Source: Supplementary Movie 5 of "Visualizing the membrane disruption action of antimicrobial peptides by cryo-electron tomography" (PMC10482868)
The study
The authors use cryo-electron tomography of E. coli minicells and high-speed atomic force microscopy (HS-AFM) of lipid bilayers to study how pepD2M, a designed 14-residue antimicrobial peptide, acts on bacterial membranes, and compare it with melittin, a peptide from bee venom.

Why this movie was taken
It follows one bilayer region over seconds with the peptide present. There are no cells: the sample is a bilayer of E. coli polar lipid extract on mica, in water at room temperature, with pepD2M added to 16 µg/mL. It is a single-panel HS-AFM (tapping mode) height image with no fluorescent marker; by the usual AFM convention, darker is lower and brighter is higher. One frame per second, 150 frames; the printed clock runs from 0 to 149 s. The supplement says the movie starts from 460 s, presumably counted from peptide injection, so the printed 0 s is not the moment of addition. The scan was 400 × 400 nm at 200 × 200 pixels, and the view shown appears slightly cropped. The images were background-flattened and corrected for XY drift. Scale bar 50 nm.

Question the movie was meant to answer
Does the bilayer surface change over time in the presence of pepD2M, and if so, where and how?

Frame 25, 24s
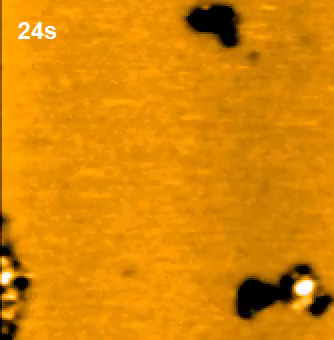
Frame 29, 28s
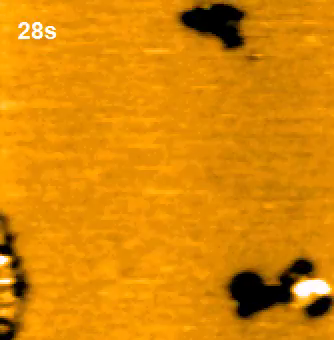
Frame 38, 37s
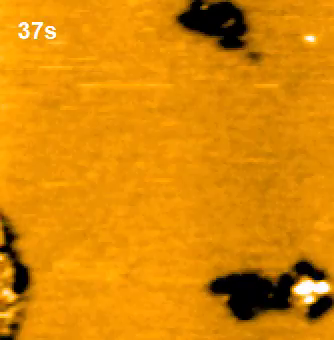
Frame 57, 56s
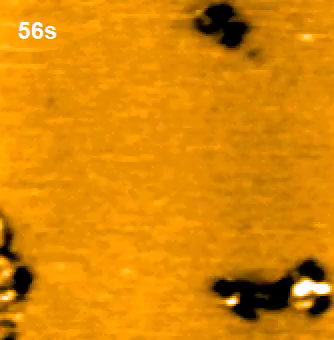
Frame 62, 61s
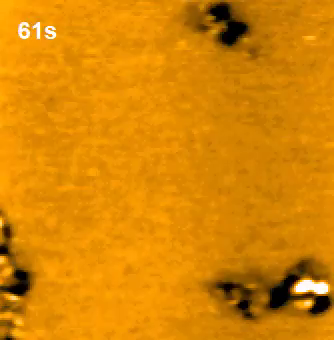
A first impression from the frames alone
Dimples invert into tall spots at the same positions, then return as dimples. Seen: a tall spot occupies the dimple near the upper hole from 26 to 63 s with flicker, and another occupies the lone dimple from about 46 to 59 s. Faint depressions return at both sites. Two independent sites make chance docking less likely. Inference: weak spots may be reversible binding sites for peptide-lipid clusters, or narrow pores from which a lipid-peptide plug protrudes and retracts. That the dimple survives occupancy suggests the material neither heals nor enlarges it.

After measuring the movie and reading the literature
Two membrane dimples briefly become bumps, then reappear
In one movie of an E. coli lipid sheet with an antimicrobial peptide, two of four tiny stationary dents each showed a flickering raised blob for about 14 and 38 seconds and then returned as dents at the same spot; what the blob is was not tested.

What cannot be tested comes first: there is no peptide-free movie, no force or dose series and no composition signal, so neither the cause nor the dependence on peptide is known. What is seen is a dark-bright-dark sequence at two of four traced dimples in one of four AFM movies.

The bilayer has a few small stationary dents besides two large holes. In the average of the first 26 frames, the two deepest in the analysed open sheet are one at upper right, about 85 nm from the upper hole, and the lone one at lower left. At upper right the height jumps from -3.4 control SD to about +10 at 26 s, flickers until 63 s, and is low again from 64 s. The lone dimple carries a weaker bump (+3.4 SD) at 46 to 59 s and is low again at 60 s. A blind detector placed 40 of 46 bright events at these two sites and the other six as singletons. None of 971 random positions behaved this way. Bright and dark centres agree to about 2 nm, one raw pixel. In the 62 s frame the upper scan lines over the site are low and the lower ones high, so it changed within a frame.

Several results limit this. The deepest small dimple, beside the upper hole, and one that formed late were never occupied. A weak bump 14 nm from the lone dimple sat outside it and later became a depression. The lone dimple was already shallowing before occupancy and an unoccupied one shallowed too, so the inference that the material neither heals nor enlarges it is not established. Heights are broad and saturated, not two-state. Movies 4, 6 and 9 showed no repeat, though they are less sensitive.

Overshoot is unlikely: such brightness lies beside a dimple in the melittin movie. A single tip change is unlikely, with onsets 20 s apart. I favour loosely docked peptide-lipid clusters, because occupancy overlaps the maximum and refilling of the large holes; but the first onset precedes that maximum by about 16 s. A retracting plug and tip-carried material remain open.

The text is silent, yet Fig. 4b shows the upper-right spot unlabelled. In peer review a referee noted immobile protrusions where holes later appear; the authors counted two, placed them at the large holes and declined to interpret. The nearest result opened, daptomycin, has humps fusing with dimples into pores. What remains new is the reversible return to a dimple, twice.

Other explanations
1. Plug already in the dimple protruding and retracting, or local bulging of the bilayer from below (about 0.3). For: fixed place, dimple returns, within-frame switch. Against: apparent heights are broad, not two levels; not separable from docking. 2. Tip-related: carried material released at dimples, or force-driven deformation (about 0.13). For: flicker along scan lines; S2 and S3 shallow together. Against: onsets 20 s apart, S3 untouched; no force test. 3. Feedback overshoot, drift or noise (about 0.03). Against: overshoot-like brightness in Movie 9 lies beside the dimple; 0 of 971 controls; offset about one raw pixel. 4. Unrelated debris landing by chance on two dimples (about 0.04): about 2e-6 under uniform landing, but landing need not be uniform.

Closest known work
Nearest: PMC7725780 (daptomycin HS-AFM; passages opened): dimples about 7 nm wide and 0.9 nm deep, oligomers and humps; humps fuse with dimples into pores with a 2 nm raised ring. Same: raised and low features at one place. Differs: dimples diffuse and the result is a pore, not a dimple again. PMC10482868 (source, opened): see above. PMC10672887 (CM15 on E. coli polar lipid; passages opened): some punctate defects reseal; no raised occupancy in the passages read. PMC12735085 (Pep-1; passages opened): peptide-lipid particles gather at low-packing rims; slow scans, no return to a dimple. PMC8465339 (alamethicin, indolicidin; passages opened): aggregates attach and leave, and the tip can move weakly bound ones; not tied to dimples. Left as new: the reversible dimple-bump-dimple sequence at a fixed site, n=2. Not found in the searches, but full texts were mostly not read.

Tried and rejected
Noise: 0 of 971 controls. Overshoot: beside, not on, the dimple in Movie 9. Bright events equally common away from dimples: 6 singletons of 46, plus a weak bump near S2 and two static bumps. Two discrete height states: not supported, broad and saturated. Repeat in Movies 4, 6, 9: none. Occupancy leaves the dimple unchanged: cannot be claimed, since S2 shallowed before and S3 without occupancy. Calibration to nm: abandoned. S1-S2 anticorrelation (-0.44, 14 frames): too few frames to use. Could not be run: peptide-free control, force and dose series, labelled peptide.

